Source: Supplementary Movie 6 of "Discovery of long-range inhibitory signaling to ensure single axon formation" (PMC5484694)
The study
The authors use cultured hippocampal neurons from E15 mouse embryos to study signalling between the axon, the cell body and the other, shorter neurites (minor neurites). One tool is LOVTRAP: a protein fused to Zdk1 is held at mitochondria by NTOM20-LOV2 in the dark and released by blue light.

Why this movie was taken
It is the control for experiments that release active RhoA or Rho-kinase in the cell body. This neuron, transfected at 2 to 4 days in vitro, carries NTOM20-LOV2 and mCherry-Zdk1 alone, with no RhoA or Rho-kinase attached. Red appears to be mCherry-Zdk1, over a grey image that appears to be transmitted light. The white square appears to mark the 20 µm region on the cell body lit at 488 nm. Single panel, no printed clock or scale bar. The legend says frames and illumination came every 5 s; the methods mention 80 min of recording, so the true frame interval is unsure.

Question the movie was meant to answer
What do the neurites do, if anything, while the cell body of a control neuron is illuminated?

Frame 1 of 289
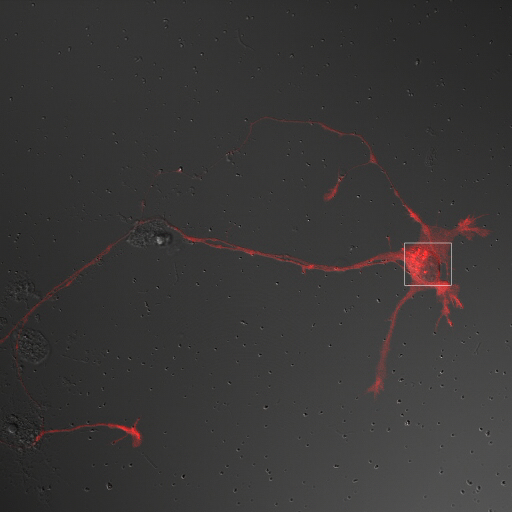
This hippocampal neuron is breaking symmetry: one neurite normally becomes the axon while the others stay short, each tipped by a growth cone where actin assembly, myosin contraction and microtubule entry decide between advance and retreat. RhoA and Rho-kinase generally favour contraction, so the study asks whether their activity in the cell body restrains minor neurites. Here, blue light should unfold LOV2 and free Zdk1 from mitochondria, but Zdk1 carries no effector. The movie therefore tests whether light or Zdk1 release alone alters the neurites.

The neuron is already well polarised in shape. Its longest process, probably the axon, runs past an unlabelled cell and appears as two closely bundled strands in places. Far out it forks, and the thinner fork curves to the base of the distant growth cone, which therefore probably tips a collateral of this axon. A second long, thin neurite has a side branch ending in a growth cone, so length alone does not settle axon identity. Three shorter neurites, probably minor ones, bear splayed, spiky tips, a shape typical of motile growth cones.

mCherry-Zdk1 is granular around the dimmer nucleus, consistent with mitochondrial capture, yet also fills the neurites smoothly, suggesting a free pool. One frame cannot show whether release has begun or which tips are moving.

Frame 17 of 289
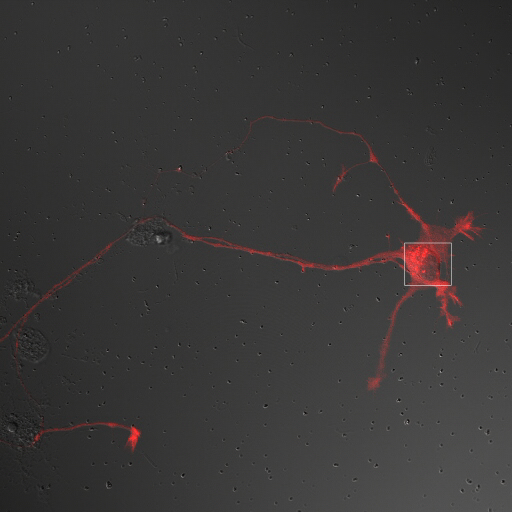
The neuron's growth cones are remodelling vigorously while the neurites behind them keep nearly the same length. The side-branch growth cone repeatedly draws back, spreads sideways and extends again, ending narrower and about 5 µm shorter. The longest minor neurite withdraws its leading spikes by about 2 µm and rounds its tip, and the tips beside the soma reshape without clear loss. Probably actin polymerisation pushes out veils and filopodia while retrograde flow and myosin pull them back, leaving the microtubule-filled shafts largely in place.

The second long neurite carries a swelling that slides roughly 20 µm toward the soma and reaches the branch point by frame 17. Actin waves in other hippocampal neurons travel mainly outward (PMC5741660), so this could be an unusual inward wave or a bolus of cytoplasm; mCherry-Zdk1 does not report actin.

The distant growth cone fans out, condenses into a compact tip, then splays again. Lying far from the lit soma, it suggests that such cycling is ordinary exploration rather than a response to light. These tips reshape by several micrometres within about three frames, fast for actin if frames are 5 s apart, which hints at a longer interval.

Somatic mCherry-Zdk1 remains granular, so release is not evident; incomplete release or rapid recapture could look the same.

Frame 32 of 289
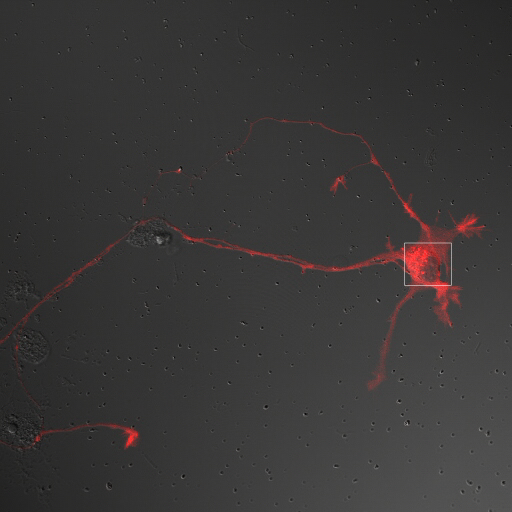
The neuron keeps exploring without committing to growth or retreat: every minor neurite still holds its ground under somatic illumination. The longest one pushes its tip slightly outward, then draws part of it back, ending with a bent, foot-like growth cone and almost no net gain. Of the tips beside the soma, the lower one fills in from separate spikes to a broader veil without its end advancing, probably because branched actin is assembling between filopodial bundles. The other stays splayed.

Protrusion is not confined to the tips. A slender side process near the base of the probable axon thickens. On the second long neurite, the inward-sliding swelling crosses the branch point and reaches the proximal shaft by about frame 27, where a swelling already lay; lateral spikes then appear there. The arriving material may feed that burst, but the timing alone does not prove it.

The side-branch and distant growth cones keep cycling between spread and compact shapes with little net movement. Somatic mCherry-Zdk1 remains granular, so the extent of release is still unproven.

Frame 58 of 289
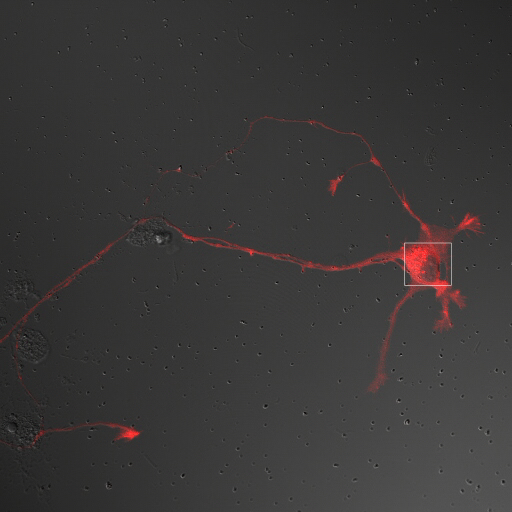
The control neuron keeps building and dismantling protrusions, with no directed retreat or outgrowth of its minor neurites. The clearest change is below the soma, where two arms, each with its own growth cone, become more distinct: the lower one trades its broad veil for a slim stalk with a small fan at the end. Probably the actin veil along its side collapses while the shaft persists; whether microtubules have entered to stabilise it cannot be seen.

The side process at the base of the probable axon spreads briefly and then thins to a barely detectable filament, so its earlier thickening was transient although its core seems to remain. On the second long neurite, a flare appears near the soma around frame 45 and a swelling lies a few micrometres farther out by the end. This would fit an outward-moving actin wave, though separate local bursts could look the same. Beyond the branch, another swelling emerges around frame 50 and also moves outward.

The longest minor neurite gains at most about a micrometre, and the other tips cycle in place. Somatic mCherry-Zdk1 is still granular, so these movements cannot be tied to its release.

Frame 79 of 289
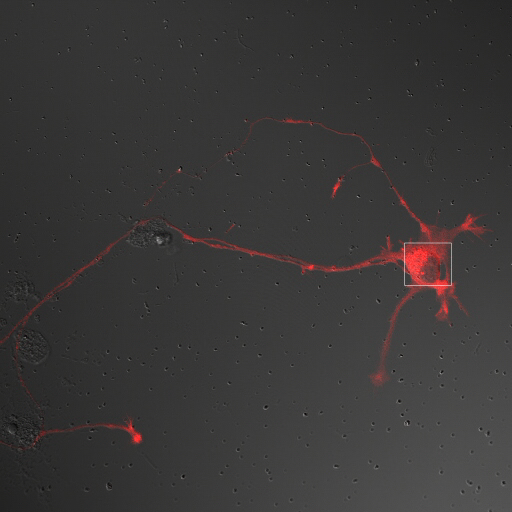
The control neuron is still reshaping its growth cones. Below the soma, the side arm gives up its fan but ends as a thin filament reaching 2 to 3 µm farther, while its sister arm draws back about 2 µm to a small splayed tip. Probably the side arm's veil collapses around an elongating filopodial bundle, which may yet refill. The longest minor neurite's tip rounds up and retreats by 2 to 3 µm, and the neighbouring tip beside the soma stays splayed.

Protrusion revives at the base of the probable axon, where the faint filament thickens and new spikes sprout beside it around frames 69 to 79, so this patch of cortex can be activated repeatedly. On the second long neurite, the flare beyond the branch moves about 13 µm outward between frames 58 and 73, then lingers, while the proximal swelling creeps some 3 µm outward. Both fit actin waves. Published hippocampal waves move at 2 to 3 µm per minute (PMC5741660); the distal flare matches only if frames are nearer 16 s than 5 s apart.

The distant growth cone also cycles, while somatic mCherry-Zdk1 remains granular, so nothing here specifically implicates the light.

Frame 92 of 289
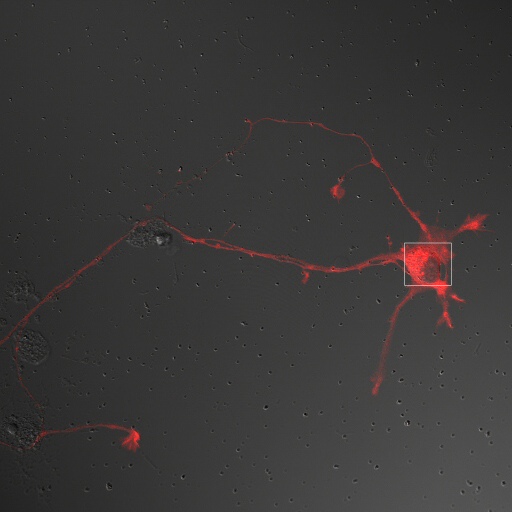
The control neuron's longest minor neurite now makes a modest advance, so lighting the soma does not prevent growth here. Its rounded tip moves outward, condenses around frame 88, then pushes on as a narrow cone, gaining about 4 µm and so recovering its recent loss. Probably adhesion briefly holds the actin network against retrograde flow; whether microtubules follow and make the gain lasting cannot be seen.

The side arm below the soma did refill, as I suspected: a veil swells at its base by frame 83 and fans out, but narrows to a short spike by frame 92. Its sister arm also slims.

Midway along the probable axon, a stub lengthens into a side process by frame 88, then shortens to a knobbed tip. In other neurons, local actin patches seed such filopodia, and few become branches. At the axon's base the extra spikes withdraw, but the thickened side process stays. The flare beyond the branch on the second long neurite appears to divide: part moves on toward the far bend, while a weaker swelling slides about 10 µm back toward the soma. The side-branch cone rounds up abruptly after frame 90, while somatic mCherry-Zdk1 remains granular.

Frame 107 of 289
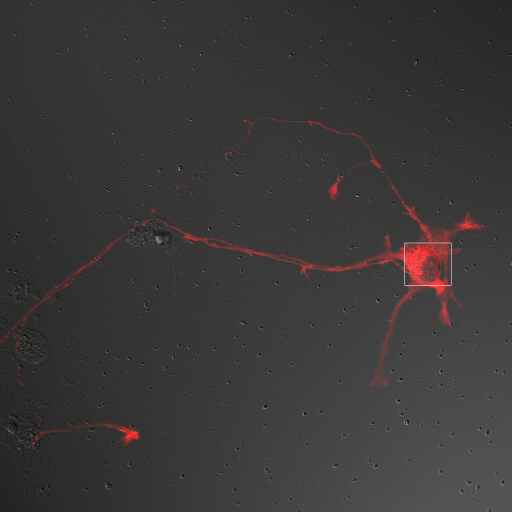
The control neuron's longest minor neurite gives back most of its recent advance, so that gain was not lasting. Its narrow tip draws in by about 3 to 4 µm and flattens into a broad, two-cornered foot by frame 107. Probably adhesion slipped and retrograde flow pulled the leading actin back while the cone rebuilt sideways; the shaft does not collapse, and the other minor neurites do not retract with it. That argues against a cell-wide contraction.

The side arm below the soma repeats its cycle: a veil fills by frame 97, breaks into spikes at frame 99, then thins to a curved filament. Its sister arm broadens instead, so the two cones run independently. The soma's own edge throws out a short spike toward the upper minor neurite by frame 107.

The side process at the base of the probable axon persists and thickens, while the midway stub thins to a filament. On the second long neurite, a new proximal swelling forms near the soma, turns spiky and shifts a few micrometres outward, fitting an actin wave. Farther out, the inward swelling slides another 20 µm and fades before reaching the branch. Somatic mCherry-Zdk1 stays granular.

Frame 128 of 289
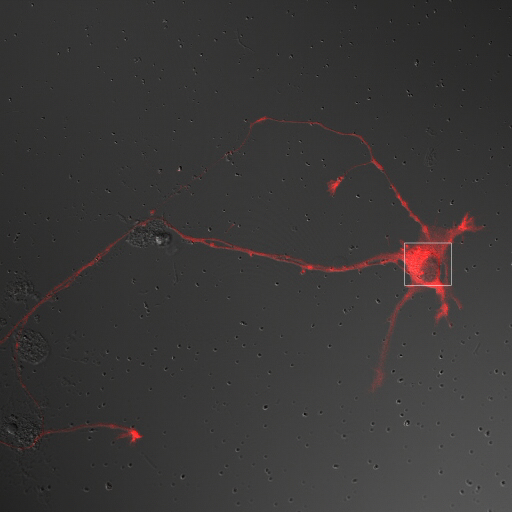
The control neuron's longest minor neurite regains most of what it lost: the broad foot narrows by frame 111 and pushes out about 3 µm by frame 114, then roughly holds as a slim tip. Retreat therefore did not commit this neurite to shortening, even with the soma still being lit.

The wave reading for the second long neurite gains support near the soma. Its proximal swelling loses its spikes and ends about 6 µm farther out, mostly between frames 117 and 121. That is about 1 to 3.5 µm per minute, depending on the frame interval, roughly the pace of actin waves in other hippocampal neurons. Beyond the branch, however, a swelling slides about 20 µm toward the soma in the same interval, and another starts inward from the far bend, so this neurite carries traffic both ways.

Elsewhere protrusions collapse locally. The side process at the base of the probable axon thins to a faint filament by about frame 117, and the midway stub shrinks to a knob. A spike at the soma's edge peaks at frame 121 and is gone by 128. Below the soma, the sister arm's cone draws back, leaving a trailing filament, while the side arm stays thin. Somatic mCherry-Zdk1 shows no abrupt loss of grain.

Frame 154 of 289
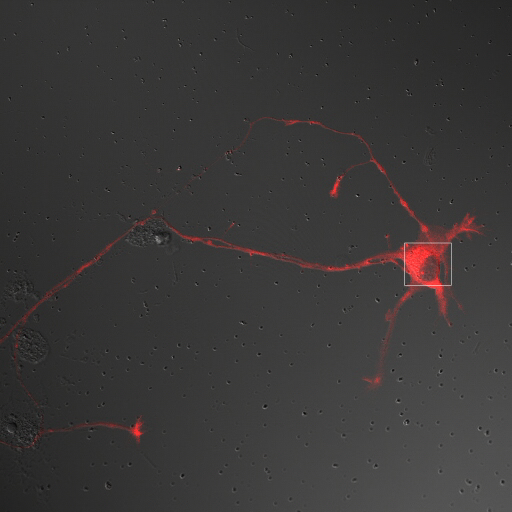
The control neuron still shows no collective retraction, and activity continues to shift between sites. Its longest minor neurite rounds its tip, then spreads a broad, side-spiked foot, ending only a micrometre or two short. By frame 154 its shaft also bears a small side bulge nearer the soma, probably a local actin burst. Below the soma, the sister arm's cone narrows into a taper along the filament it had left behind, so the arm keeps its reach without its veil.

On the second long neurite, the proximal swelling sprouts brief spikes at frame 137; a swelling then appears nearer the soma at 141 and lies about 5 µm farther out by 154, fitting recurring outward waves. Beyond the branch, the swelling from the far bend slides about 16 µm inward until frame 140, then lingers and creeps back out by a few micrometres. A simple one-way wave does not explain that reversal.

The axon's midway stub fades almost completely, so it did not become a branch. The side-branch cone narrows to a club, and the distant cone compacts then splays. The soma's grain looks softer, but its nuclear signal does not rise, so slow focus drift explains this better than mCherry-Zdk1 release.

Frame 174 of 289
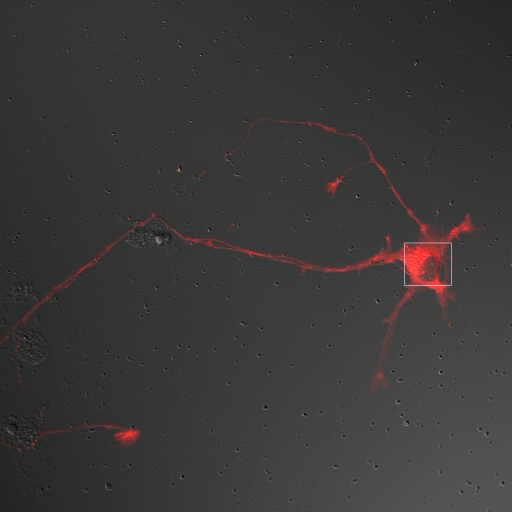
The control neuron's strongest new protrusion is at the base of the probable axon: spikes appear by frame 164, a veil fills between them by 167, and one process about 8 µm long remains by 171 to 174. Probably branched actin refilled around the thin filament left there, since this patch has fired before. Protrusion so close to the lit region argues against somatic light suppressing outgrowth nearby.

The longest minor neurite keeps its length, trading its foot for a slim tip and then a small fan, while the bulge on its shaft persists and sharpens into a spike. The upper minor neurite pushes filopodia about 4 µm farther by frame 162, then loses them. Below the soma, the sister arm thins to a filament as the side arm's base refills. Midway along the axon, the faded stub restarts by frame 164.

On the second long neurite, the proximal swelling fades. Beyond the branch, swellings twice slide 15 to 25 µm toward the soma, the second fanning out around frame 171. Inward travel is therefore frequent here, whether carried by actin or by cytoplasm moving in the shaft.

The side-branch cone reaches farther when slim than when splayed. The softened somatic grain gives no clear sign of mCherry-Zdk1 release.

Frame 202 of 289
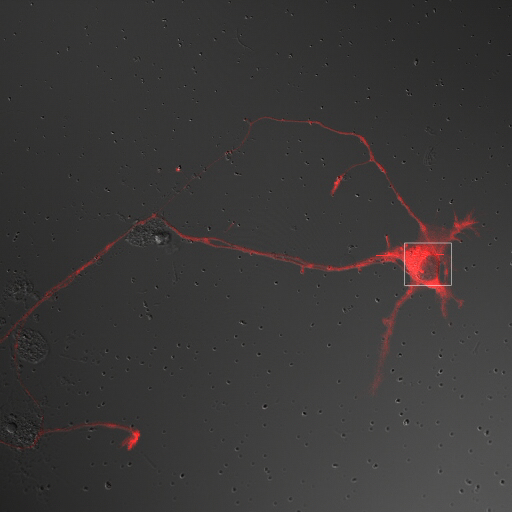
The control neuron thins protrusions in several places while its main shafts and reach stay put. Below the soma, the sister arm's long filament fades by about frame 188, a veil fills the arms' base by 193, and two short, bright arms stand apart by 202. A very faint filament still reaches the sister arm's former end throughout, so the arm has lost bulk rather than reach, probably because cytoplasm drains from a bundle that stays attached; drifting focus adds to the dimming.

The longest minor neurite exchanges its fan for a faint, tapered tip without shortening. The protrusion on its shaft flattens by 183, regrows as a spike at 188, spreads to both sides at 193 and becomes a swelling that edges 2 to 3 µm outward by 202, which would fit the start of an actin wave. The upper minor neurite grows short curved spikes along its side.

The process at the base of the probable axon thins around its persistent filament; the straight streak beside it is probably a scan artefact. On the second long neurite, a flare moves outward until 190, while another swelling slides inward to nearer the branch by 202. The soma stays smooth-looking without a nuclear rise, so release is not evident.

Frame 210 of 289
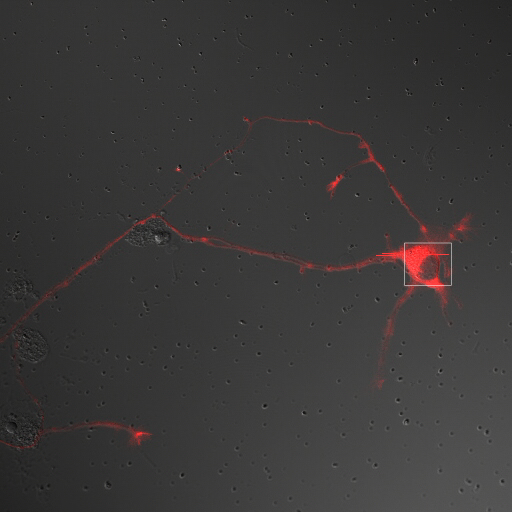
The control neuron keeps swapping broad veils for thin filaments, again without collective retraction. Below the soma, the sister arm's faint filament brightens again from about frame 204 to the same end point while the side arm thins. Cytoplasm probably re-enters the surviving bundle, so the earlier fading was a reversible phase and not a retraction.

The longest minor neurite gathers a small fan at its tip; any shortening is hard to judge because frames 209 and 210 lose focus on the thin edges. On its shaft a spike reappears at the old site around frames 206 to 207, while the swelling lies about 4 µm farther out by 210. On the second long neurite, the inward-sliding swelling arrives just beyond the branch and flares there.

The distant growth cone shows how a cone can rebuild forward. It compacts at frame 203, spreads a faint veil ahead of its dense core by 206 to 207, and by 210 a dense core sits several micrometres farther out. Probably the thin lamella adheres and cytoplasm then fills it. This happens far from the lit soma. The soma looks smooth, but its nucleus darkens, which fits defocus and not mCherry-Zdk1 release.

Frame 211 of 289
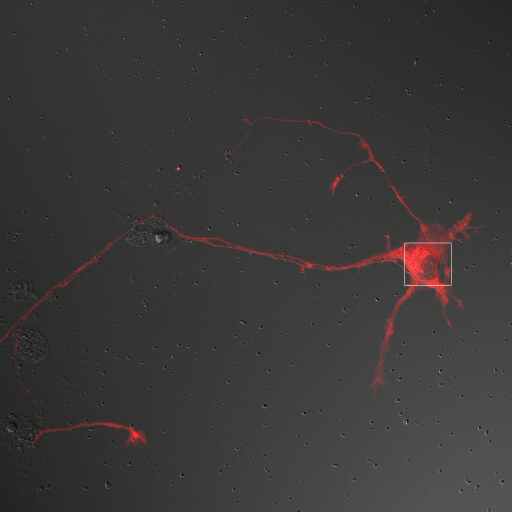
The control neuron has probably changed little in this single step: the focus moved closer to the substrate, so its thin, adherent edges look sharper and brighter all at once, and even the unlabelled surroundings change. The fuller neurites are therefore not a growth burst. Likewise, the brighter nucleus, less intense soma and sharper grain come from the new focal plane and should not be read as mCherry-Zdk1 being released or recaptured. The grain that returns around the nucleus does suggest that much of it is still held at mitochondria.

The sharper plane shows what the neuron maintains near the soma: a flat lamella between the second long neurite and the neighbouring minor neurite, whose tip carries several curved side spikes. Below the soma, the side arm ends in a small knobbed cone beside its sister's long, intact filament. The longest minor neurite ends in a splayed foot with its reach preserved, so it had not retracted before the focus changed.

The side-branch cone narrows and the distant cone's leading point draws in slightly, which fits continued cycling but is hard to separate from refocusing.

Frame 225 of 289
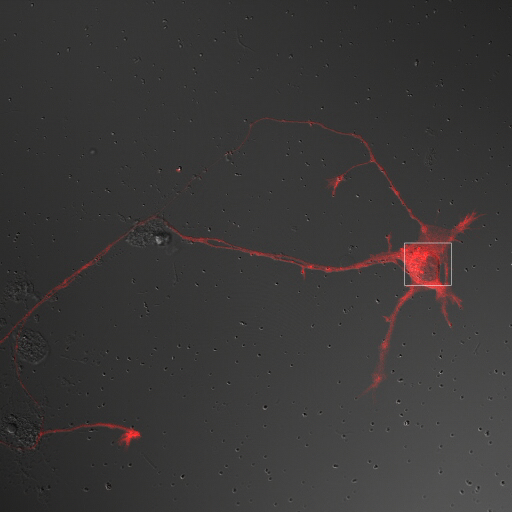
The control neuron keeps restarting protrusions at the same sites, still without coordinated growth or retraction. The longest minor neurite holds its length as its splayed foot tapers around a dense core with fine, faint extensions. The swelling on its shaft moves another 6 to 7 µm outward, while a side spike regrows at the original site. Since frame 188 it has advanced about 0.3 µm per frame, or 1 to 3.5 µm per minute depending on the interval, which makes an outward actin wave likely.

The upper minor neurite loses its curved side spikes, splays around frame 218, then extends straight filopodia about 2 µm beyond its former tip. Below the soma, the side arm refills with a veil while its sister holds its reach.

At the axon's base, the persistent side process thickens, lengthens and forks around frames 218 to 221, then shortens. Midway along the axon, the stub broadens into a two-legged protrusion, extends a spike of about 6 µm by frame 223, then shortens, so that patch probably remains primed for actin assembly. The flare beyond the branch fades, while the distant cone cycles and draws in slightly. Somatic mCherry-Zdk1 remains granular.

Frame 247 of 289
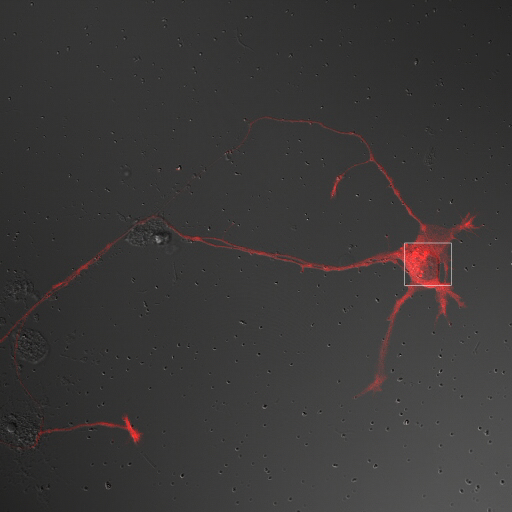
The control neuron is thinning several side protrusions while its main shafts keep their length, so most local actin assembly still fails to found branches. The process at the base of the probable axon narrows to its bare filament, and the midway protrusion shrinks to a nub. The longest minor neurite's shaft bursts once more at its old site around frames 229 to 233; this burst then slides several micrometres toward the soma, leaving the outer shaft smooth. Its tapered tip rebuilds as a broad foot with similar reach. The outward-moving swelling on this shaft fades before it reaches the tip, so the foot need not depend on a wave arriving.

Below the soma, the two arms trade shapes: the side arm slims as its sister spreads a veil. The side-branch cone narrows to a club by frame 240. Along the distal axon, a swelling briefly spikes at frame 240, with a bright patch farther out by 247, fitting a wave or separate bursts.

The distant cone swings from one-sided fans to a bar across its shaft, probably testing adhesion on both sides. Somatic mCherry-Zdk1 remains granular.

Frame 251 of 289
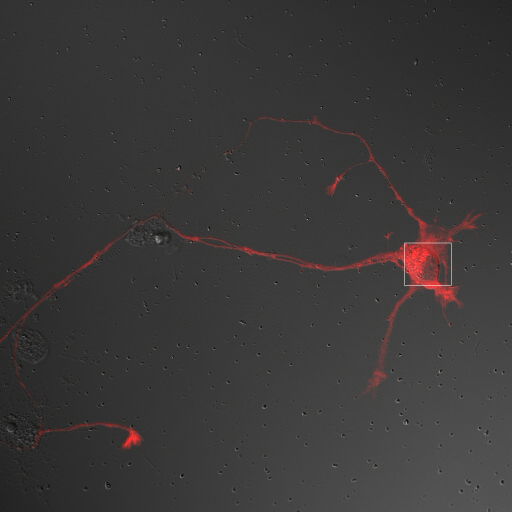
The control neuron still redirects each growth cone on its own schedule, without a shared retraction. The distant cone loses one side of its crossbar by frame 248, tapers to a point at 249, rebuilds the bar at 250, then fans to one side by 251. Probably actin assembly switches between flanks; whether the bias becomes a lasting turn is unclear.

Near the soma, the sister arm's veil disappears between frames 250 and 251, leaving a filament with similar reach, while the side arm fills broadly. The upper minor neurite extends its fingers about 2 µm, and the longest one swaps its side extension for a spiky foot. The side-branch cone shortens as it spreads, then slims again.

The midway axonal nub almost disappears. At the axon's base, the tip of the persistent thin filament bursts into spikes, so that bundle can rebuild a small cone at its far end. On the second long neurite, a swelling at 250 gives way to others nearer the soma and beyond the branch. So many simultaneous changes at 251 could reflect a recording gap. Somatic mCherry-Zdk1 remains granular.

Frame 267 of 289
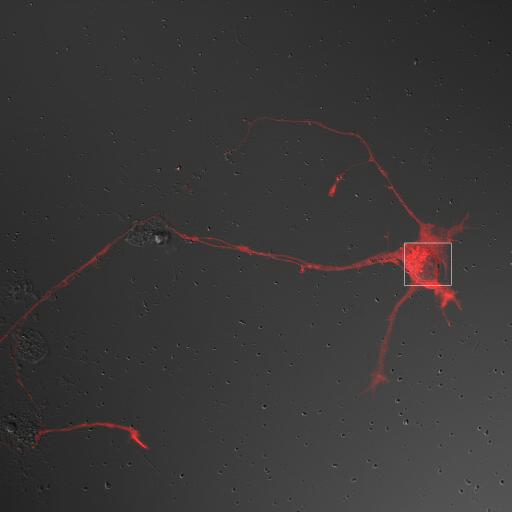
The control neuron reorganises its distant growth cone most strongly, ending with a net advance that cannot be credited to light on the faraway soma. The one-sided fan breaks into spikes by frame 256 and condenses by 259. A spiky flare then erupts on the shaft about 8 µm behind the tip at 260 to 261, and is gone by 264 as the cone splays. By 267 a dense spike reaches roughly 4 µm past the former tip. In other hippocampal neurons, an arriving actin wave can enlarge the cone and transiently pull it back (PMC5741660); this flare starts close behind the tip and vanishes within a few frames, so a local burst is likelier than a travelling wave.

The spiky tip on the filament at the axon's base quietens, leaving the thin stalk, and a midway axonal stub restarts by about 258. On the second long neurite, side spikes appear farther out than the earlier proximal swelling.

The upper minor neurite draws its fingers back by 4 to 5 µm, while the longest and the arms below the soma keep their reach. Somatic mCherry-Zdk1 remains granular.

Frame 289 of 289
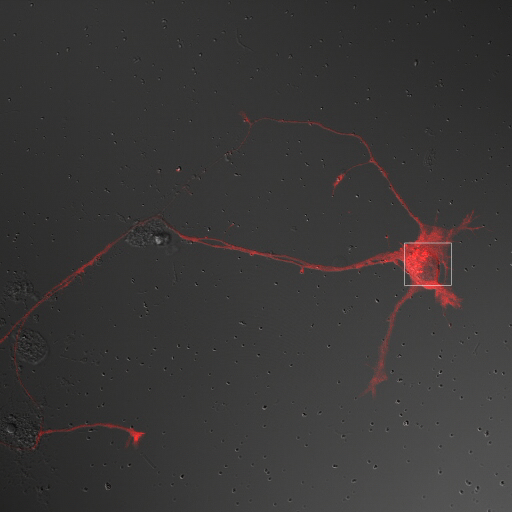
The control neuron reaches the end of recording still cycling its growth cones, with no coordinated retraction of its minor neurites. The longest keeps its reach as its foot broadens, and the upper one extends two fingers by roughly 2 to 4 µm. Below the soma, the arms fill into one stubby veil while the sister arm's long filament dims, though it still reaches its former end; these arms have dimmed and refilled before.

The distant cone swings its spike backward by frame 278, then splays, so its 4 µm gain at 267 was another exploratory phase. The side-branch core draws back 4 to 5 µm, leaving a thin filament, probably an actin bundle still attached ahead. The second long neurite sprouts a small fork at its far bend after a swelling creeps outward toward it, and a flare on the distal axon at 285 is gone by 289.

This argues that illuminating the soma does not by itself drive minor-neurite retraction, a needed check because blue light on neurite tips does so in a neuroblastoma line (PMC6890775). Because somatic mCherry-Zdk1 stays granular and the nucleus does not brighten, the movie cannot confirm how much was released, so it tests the light more securely than the freed Zdk1.

